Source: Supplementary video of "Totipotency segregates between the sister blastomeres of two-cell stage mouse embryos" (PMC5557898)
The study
The authors separate the two blastomeres of two-cell mouse embryos, culture them apart as monozygotic twin pairs, and compare the members of each pair in later development, cell lineages and gene expression.

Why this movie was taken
It documents the bisection method used to make the twin pairs. A live two-cell embryo is seen in transmitted light with Nomarski optics on an inverted microscope; the colours come from the optics and there is no fluorescent marker. The holding pipette is on the right and applies suction; the spiked, bevelled bisection pipette is on the left. The embryo starts inside its zona pellucida. The medium lacks calcium and phosphate and is slightly hypertonic. Embryos were usually from B6C3F1 females mated to CD1 males and were bisected within about 2 h of first cleavage; the cross for this embryo is not stated. Single panel; no clock or scale bar is visible in the first and last frames, and frame interval and scale are not given.

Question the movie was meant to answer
How do the zona pellucida and the two blastomeres respond to manipulation with the two pipettes, and in what condition is each afterwards?

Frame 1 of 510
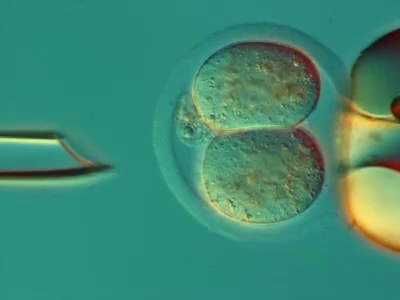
This is a mouse embryo just after its first cleavage: two sister blastomeres inside the zona pellucida, the elastic glycoprotein coat that the oocyte secreted and that normally keeps the cells together until hatching. The sisters divided one zygote's cytoplasm between them and carry copies of the same genome. In other work a single blastomere of this stage can develop into a normal individual, although both members of a pair are rarely born (PMC8563712), which is why separating them can yield monozygotic twins and why the two members are worth comparing. The manipulation will test how far the coat deforms before it tears, and whether each cell can leave its sister with its membrane intact.

For now the embryo appears undamaged. The zona is a continuous shell resting against the holding pipette, and the spiked pipette has not touched it. Both blastomeres have smooth, unbroken outlines and evenly granular cytoplasm, with a clearer central area in the lower cell that may be its nucleus. They press together along a broad, nearly flat interface, with a granular polar body beside one end of the cleavage plane. Calcium-free medium probably weakens this contact by disabling E-cadherin, and mild hypertonicity probably draws some water out of the cells, leaving them more slack and widening the perivitelline space. A midbody bridge could persist this early, but none is resolved.

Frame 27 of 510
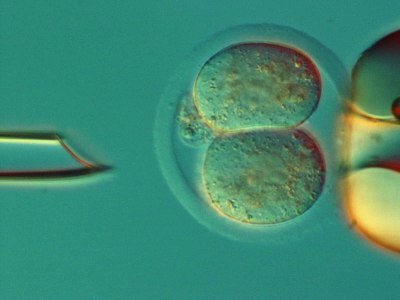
The embryo did not visibly change over this interval. The spiked pipette has still not reached the zona, and both blastomeres keep their smooth outlines, granular cytoplasm and broad shared interface, with the polar body still beside one end of it.

This steadiness gives a baseline for the manipulation. The holding pipette's suction acts on the zona, and the blastomeres stay rounded on the side facing its mouth, separated from the coat there by perivitelline space, so the pull is not visibly distorting them. Neither cell shrinks or blebs during this stretch, which suggests that any water loss to the slightly hypertonic medium is too slow to see here or had already levelled off. Low calcium alone is also not visibly parting the sisters: their contact has not narrowed, perhaps because the zona still confines them or because residual adhesion persists.

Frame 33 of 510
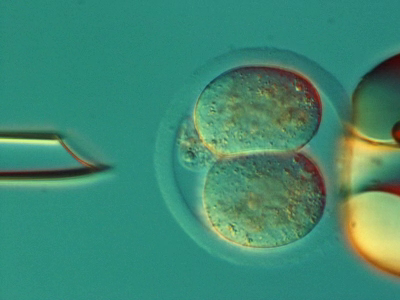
The embryo is carried as one unit as the holding pipette shifts it sideways, bringing the cleavage plane closer to the line of the spike, which stays still and has not touched the zona. The aim is probably to let the spike enter between the sisters rather than through one: before the move it pointed at the body of the lower cell, and now it points just below their interface.

Suction grips only a patch of zona, yet the shell keeps its round outline, so the coat is stiff enough to pass this gentle pull to its contents without visibly stretching. Both blastomeres and the polar body travel with it, with no visible lag, rotation or sliding between the sisters. Confinement by the zona, drag from the perivitelline fluid and any remaining cell contact could each contribute; this slow, small displacement cannot separate them. The blastomeres' outlines and broad contact are unchanged, so the repositioning itself has caused no visible injury.

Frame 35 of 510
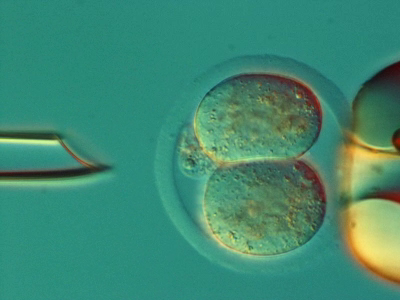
The embryo still moves as one body: the holding pipette carries it farther in the same direction, and the spike, which stays still, is now almost level with the polar-body end of the cleavage plane. Along that line the spike would meet zona first, then the perivitelline space holding the polar body, and then the groove where the sisters meet, instead of the broad face of the lower cell. That path probably spares both blastomeres, since the polar body is a by-product of meiosis that later development does not need.

The zona stays round and seated on the pipette. Both sisters keep their outlines, their interface and their positions relative to the polar body, so this step has neither strained the coat nor sheared the cell contact enough to see. It shows only that the contents follow the shell under a gentle push; the strength of the adhesion between the sisters remains untested.

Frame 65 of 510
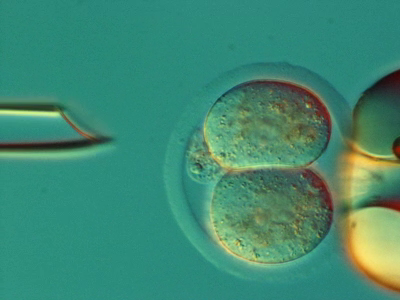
The zona is now yielding a little to suction. Over this interval the embryo creeps steadily toward the holding pipette while the pipette's mouth barely advances or retreats, and faint streaks appear inside the mouth. Probably a small patch of the elastic glycoprotein coat is being drawn in as suction rises, or the coat is simply seating more firmly; a change of focus could also contribute to the streaks. The rest of the shell stays round, so the strain remains local.

The blastomeres and polar body follow without visible rotation, and the sisters keep their broad interface and smooth membranes, so the coat and perivitelline fluid still shield them from the pull.

Late in the interval the spike, still clear of the zona, shifts sideways and now faces the upper blastomere, away from the cleavage plane. The alignment I described earlier was therefore not a settled entry path between the sisters, and advancing along this new line would threaten the upper cell.

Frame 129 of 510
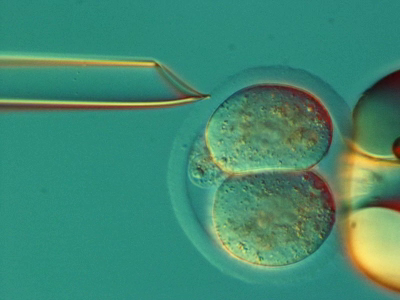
The spike has now reached the zona at its shoulder beside the upper blastomere, and the coat appears to be carrying the load. Early in the interval, as the focus passes through another depth, a rounded plug of coat shows inside the holding pipette's mouth; this supports the idea that suction has drawn a small elastic patch inward. When the tool arrives, the embryo is pushed slightly sideways and tilts while the holding pipette stays still, so the coat seems to pivot about that gripped patch. It then swings partly back once the spike eases, probably because the patch acts as an elastic hinge. The tip and embryo are now sharp together, so they lie close to one plane, with the tip overlapping the coat's outer part. No dent, tear or leak is visible, so penetration is not yet shown.

The upper blastomere is still separated from the tip by zona and perivitelline space, but the line of approach crosses its edge. Both sisters and the polar body tilt with the coat, and the sisters keep their smooth outlines and broad contact. This brief rocking therefore did not part or visibly injure them, although it loaded their adhesion only lightly.

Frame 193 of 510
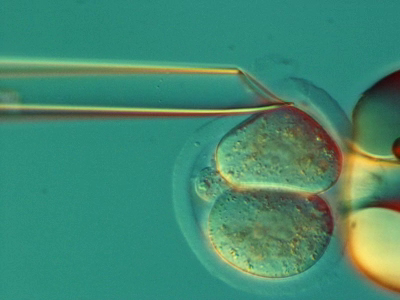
The zona has probably been torn open beside the upper blastomere. The spike first drives the coat ahead of it into a rounded bulge, swinging the whole embryo about its suction-held patch and moulding the cell beneath into a wedge. It carries the bulge up to the holding pipette and then slides past, so the coat is probably pinched between the two glass surfaces, where the spike can cut or tear it. As the embryo swings back the coat does not regain its smooth curve: an edge now stands free near the tip, with faint wisps beyond it. A second deep pass over the same place tilts the embryo again and probably widens the slit, and by the end the tip lies in the gap against the upper cell. My earlier guess of an entry between the sisters was wrong.

The upper blastomere stays peaked toward the opening even when the tip is clear of it. Its cortex may recover slowly, or the altered zona may still be shaping it; low turgor in hypertonic medium could help it yield without bursting. Its outline remains continuous, with no visible cytoplasmic leak. The sisters and polar body still rotate together, so the contact survives this stronger loading.

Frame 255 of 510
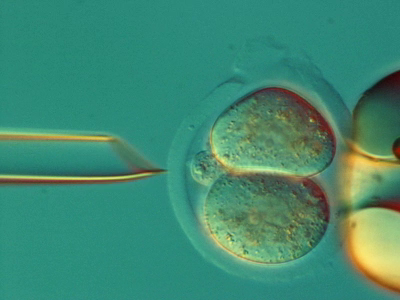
A third deep pass reopens the damage before the tool is withdrawn: the embryo swings about its gripped patch and the upper blastomere is pressed into a wedge once more. The torn zona then stays open while that cell largely recovers, so the coat has been permanently damaged and the cell only deformed. Once the tool leaves, two free edges with ragged wisps remain beside the upper cell and do not close, as expected if a crosslinked glycoprotein mesh has been cut and nothing rejoins it. This strengthens the case for a real tear.

The blastomere's sharp peak rounds into a blunt dome soon after unloading and then barely changes, probably because cortical tension restores it quickly. A slight taper remains, so the coat may still be shaping it. It does not bulge through the gap: the opening alone does not expel the cell, perhaps because it is slack and still held to its sister. Neither cell leaks or blebs, and their contact remains broad.

The embryo swings back upright, and the spike now meets the intact zona just outside the polar body without denting it. Pressing here could squeeze a blastomere toward the slit, but that is a guess.

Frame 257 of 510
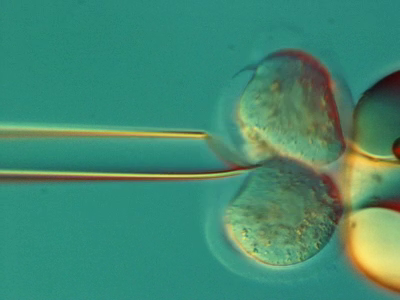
The upper blastomere is being squeezed into the slit in the zona, which supports my guess about pressing here. The spike drives the polar-body side of the coat inward until it bulges on either side of the tool, and the tip overlaps the groove between the sisters. This looks more like deep denting than a second tear, though piercing cannot be excluded. With its volume reduced, the shell probably pressurises the perivitelline fluid and pushes the cells directly, so the upper cell moves where the coat no longer resists: its leading dome now passes the free edge of the slit.

The polar body is pressed into the groove against the upper cell. That blastomere tilts and lengthens toward the opening, while its sister flattens against the tool and stays within the coat. Their interface tilts and shortens, so the contact may be starting to peel, but they still touch. Both outlines look continuous with no visible leak; the streaked granules are probably motion blur, so internal flow cannot be judged.

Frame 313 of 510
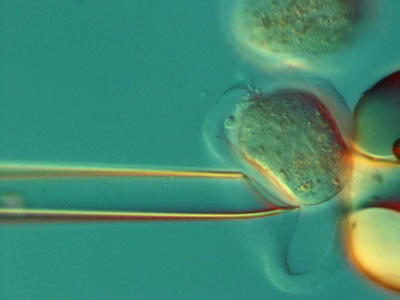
The first blastomere has left the zona whole, and the coat is now being used to push out its sister. Two squeezes make the upper cell bulge through the slit with a waist at its rim, and each time it slips back when the tool eases, so partial extrusion is reversible. A third and deeper squeeze ejects it within about two frames. It comes to rest just outside the slit, granular, smooth and somewhat oval, with no visible leak. Probably the cell is drawn back until more than half of it is outside, after which pressure and its own rounding carry it through.

The sister's former contact face becomes convex and no bridge is visible between the cells, so their adhesion was weak enough to peel without obvious tearing. The polar body material stays behind as a clump of several granular bodies, probably broken up by the pressing.

The zona springs back from each squeeze, but a small nick now marks its outer face where the spike pressed. Its inner face stays continuous, so this is probably shallow damage and not a second tear. The spike then dents the coat again beside the remaining blastomere. A first push only shifts that cell toward the holding pipette; on the next it flattens and lengthens toward the slit while empty coat folds behind it.

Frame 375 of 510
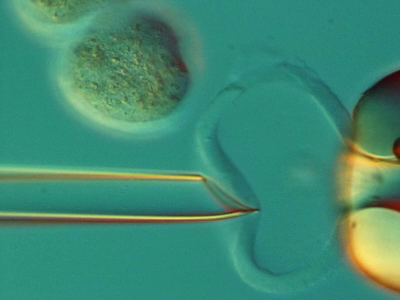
Both blastomeres are now free of the zona, so the twin pair has been separated from its shared coat. Like the first, the second cell needs repeated pressing: it bulges through the slit with a waist at its rim, slips back still elongated, and on the next push passes out within about two frames, pinched in the middle by the rim. Its quick rounding suggests that cortical tension and the membrane survived the squeeze, and no leak is visible. A fold on its underside shows that some slack membrane remains. The failed push also flushes granular polar body material through the slit, so much of what I said stayed behind leaves here; one small shiny body is still seen inside.

The spike next folds the empty coat against the holding pipette. A small out-of-focus body is squeezed up to the slit, then moves back inside as the coat reopens and refills with fluid. The zona regains nearly its earlier shape, dented only where the tip still presses, so its resilience belongs to the glycoprotein mesh itself, without support from cells inside.

The second cell stays at least partly in view and turns as it drifts away, becoming the nearer of the pair. The first passes out of view and reappears beyond it. Blur hides whether they have touched again.

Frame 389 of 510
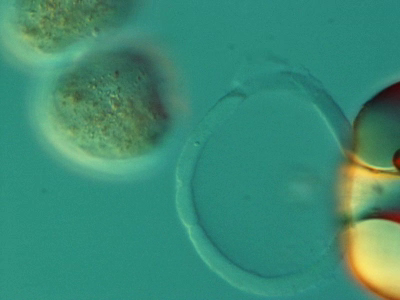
The empty zona completes its elastic recovery once the spike lets go: the deep fold opens within a few frames of the tool backing off, and the coat then holds a full, nearly round shape with no cells inside. Its glycoprotein mesh thus returned the stored strain quickly, while the slit stays gaping with the same free edge and wisps, because cut filaments cannot rejoin. Small nicks remain on the outer face near where the spike pressed. They are probably shallow local damage, as no opening through the coat is visible there, which again favours denting over a second tear.

Both blastomeres drift further into view side by side in two stages. The first coincides with the spike's withdrawal and nearly stops once it has gone, so its fluid wake probably carries them. They move again near the end, partly alongside the coat as the holding pipette shifts and then faster than it, so something else, perhaps movement of the dish, is now acting. The nearer cell stays rounded and granular, without blebs or leakage. Its changing granule pattern probably reflects a different optical section rather than cytoplasmic streaming. The sisters travel together, but blur at their margins hides whether they touch or have re-adhered.

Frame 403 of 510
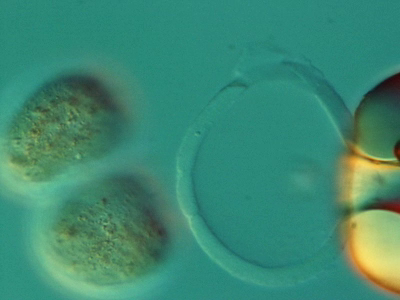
Both blastomeres now lie fully in view as a passive pair, and neither shows visible injury from being squeezed out. They move about one cell diameter past the empty zona and stop together, keeping the same spacing and tilt. Each cell's granule pattern also holds its place, so neither rolls or shows cytoplasmic streaming. The spike is out of view and the held coat stays still for most of this travel, so the dish moving under cells resting on its floor explains it better than a fluid wake, although a gentle current remains possible.

The sisters differ in shape: the first one pushed out is distinctly oval, while the second, which I followed from its exit, is rounder with a blunted side. Recovery is therefore less complete than "rounded up" implied. Low turgor in hypertonic medium and slow cortical relaxation probably preserve the elongation. Both outlines look continuous, with no blebs or leakage. A gap seems to separate them, but the blurred edges cannot exclude contact.

The zona stays open at the slit and otherwise round, moving slightly with the holding pipette.

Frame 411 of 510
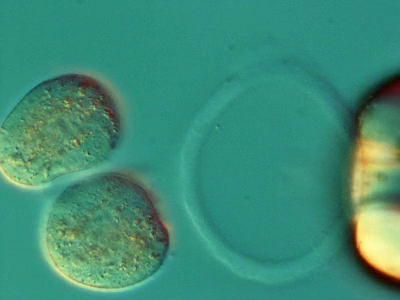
Both blastomeres have come through extrusion with their surfaces apparently whole: as the focus moves to their level, each shows a smooth, continuous margin around dense granular cytoplasm, with no leakage or large blebs. The abrupt change in granule pattern is a new optical section, not streaming, because the cells keep their positions and shapes. They sharpen while the zona blurs, so they lie at a different depth from the held coat, which fits my idea that they rest on the dish floor.

A narrow gap now separates most of the facing margins, so the broad interface has not re-formed, though a small contact at another depth remains possible. The oval cell is flattened, even slightly hollowed, where it faces its sister, probably retaining deformation because its cortex is slack. The sister is nearly round, rounder than I judged through the blur, apart from a small notch or bump on its margin, perhaps local cortical wrinkling or adhering debris. Membrane continuity alone cannot establish viability.

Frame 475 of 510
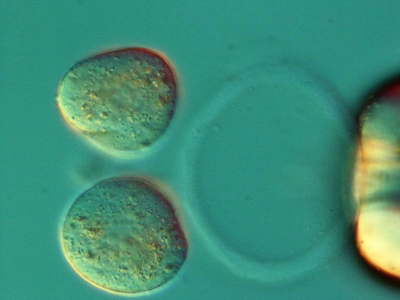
The two blastomeres are moved apart as independent cells while the spiked pipette returns beside them, so whatever still joined them, if anything, was too weak to hold. After a quiet stretch the oval cell begins to roll over its sister. The tip then comes into view, reaches this cell's outer margin and backs off, and afterwards points toward the rounder sister. The narrow gap opens mainly in this period, as their centres part by about a sixth of a cell diameter, and it widens only slowly after the tip leaves. The oval cell started moving before the tip was visible, so it was probably driven by fluid the tool displaced, with a direct nudge possible. The aim is probably to keep the twins apart, since zona-free sisters placed together can reunite (PMC6884417).

No bridge or stretched membrane appears as they part, which makes the small hidden contact I had left open unlikely. The oval cell shows no puncture or leak where the tip reached it. As it turns, its hollowed face is seen obliquely as a shallow crease beside a bulge, so its outline looks triangular. The deformation persists, consistent with a slack cortex, although rolling makes any relaxation hard to judge. The sister's marginal notch softens, by relaxation or a slight turn. A blurred body between them, at another depth, could be polar body debris. The empty zona is unchanged.

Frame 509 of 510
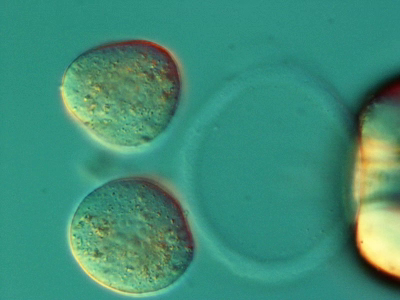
The twins end the movie as separate, apparently intact cells, with little but slow passive motion left. Both creep toward the empty zona, the rounder sister slightly farther, and the oval one also edges away from her, so the gap widens a little. Unequal drift fits a weak current or slight rolling, and nothing stretches between them.

The oval cell's crease fades and its lower margin smooths, although its outline stays roughly triangular. Cortical tension may be slowly relaxing the fold, but a small turn could also hide it. The sister remains nearly round with one flatter side, where a tiny body beside the margin could be debris or a minute bleb. A smoother central area in her granular cytoplasm may be the nucleus.

Neither cell visibly leaks or lyses, while the zona keeps its round shape. The coat thus bore the lasting damage, and the blastomeres mainly deformed; whether both remain viable needs culture to show.

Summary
The zona pellucida, an elastic glycoprotein coat, confines two sister blastomeres whose contact is probably weakened by calcium-free medium. Through frame 65 the embryo moves as one unit, and suction then draws a small plug of coat into the holding pipette (seen near frame 73). By frame 129 the spike reaches the zona. It drives the coat against the holding pipette in deep passes near frames 137–147, 170 and 200, and the coat probably tears during the first, beside the upper blastomere. That cell is moulded into a wedge, then mostly recovers by frame 255 while the slit stays open. From frame 257 pressure on the polar-body side pushes the upper cell into the slit; it slips back twice and leaves at frames 278–280. Its sister bulges out and slips back once (frames 321–326), then leaves at frames 329–331. By frame 389 the empty zona springs back round but remains slit. The blastomeres lie close together at frame 411, part mainly at frames 436–452 while the spike is beside them, and end as two unequally shaped cells with continuous outlines at frame 509.

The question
The movie answers this partly. Frames 137–257 show the zona resisting, denting and apparently tearing, and frame 389 shows elastic recovery around a permanent slit. Each blastomere bends, narrows to a waist at the slit, passes out within about two frames and rounds up, without a visible bridge, leakage or lysis (frames 258, 278–280 and 329–331). At frame 509 both look intact: one is nearly round, the other roughly triangular, so recovery is incomplete or uneven. Small nicks mark the second denting site, but no opening through the coat is seen there. It remains unclear whether either membrane was briefly wounded and resealed. In related work, blastomeres damaged by bisection lysed at once or within 20–30 minutes (PMC6884417), and the real duration of this movie is not given. Viability and developmental potential need culture.

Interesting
First, the twins recover shape unequally (frames 403–509). The rounder cell can be followed from its exit and is the second one out; the oval one is therefore the first, which was moulded by the spike during the tearing and squeezed three times. Unequal handling may explain the difference, as may cortical tension, and viewing angle contributes. Measuring tension by micropipette aspiration, and culturing both with exit order recorded, could show whether the manipulation itself makes twins differ.

Second, the sisters part without a visible bridge (frames 279–285 and 436–475). In other work, mouse blastomeres can remain joined by microtubule bridges after division. Here the bridge may have been cut or broken unseen; I have low confidence. Membrane and microtubule labels during bisection, with and without calcium, would separate bridge rupture from loss of adhesion.

Third, the empty zona recovers from deep folding within a few frames, and its slit does not visibly lengthen then (frames 375–389). The mesh therefore probably stores strain and may blunt tears. I am fairly confident of the recovery, less so of tear resistance. Indenting empty zonae with graded slits would test both.

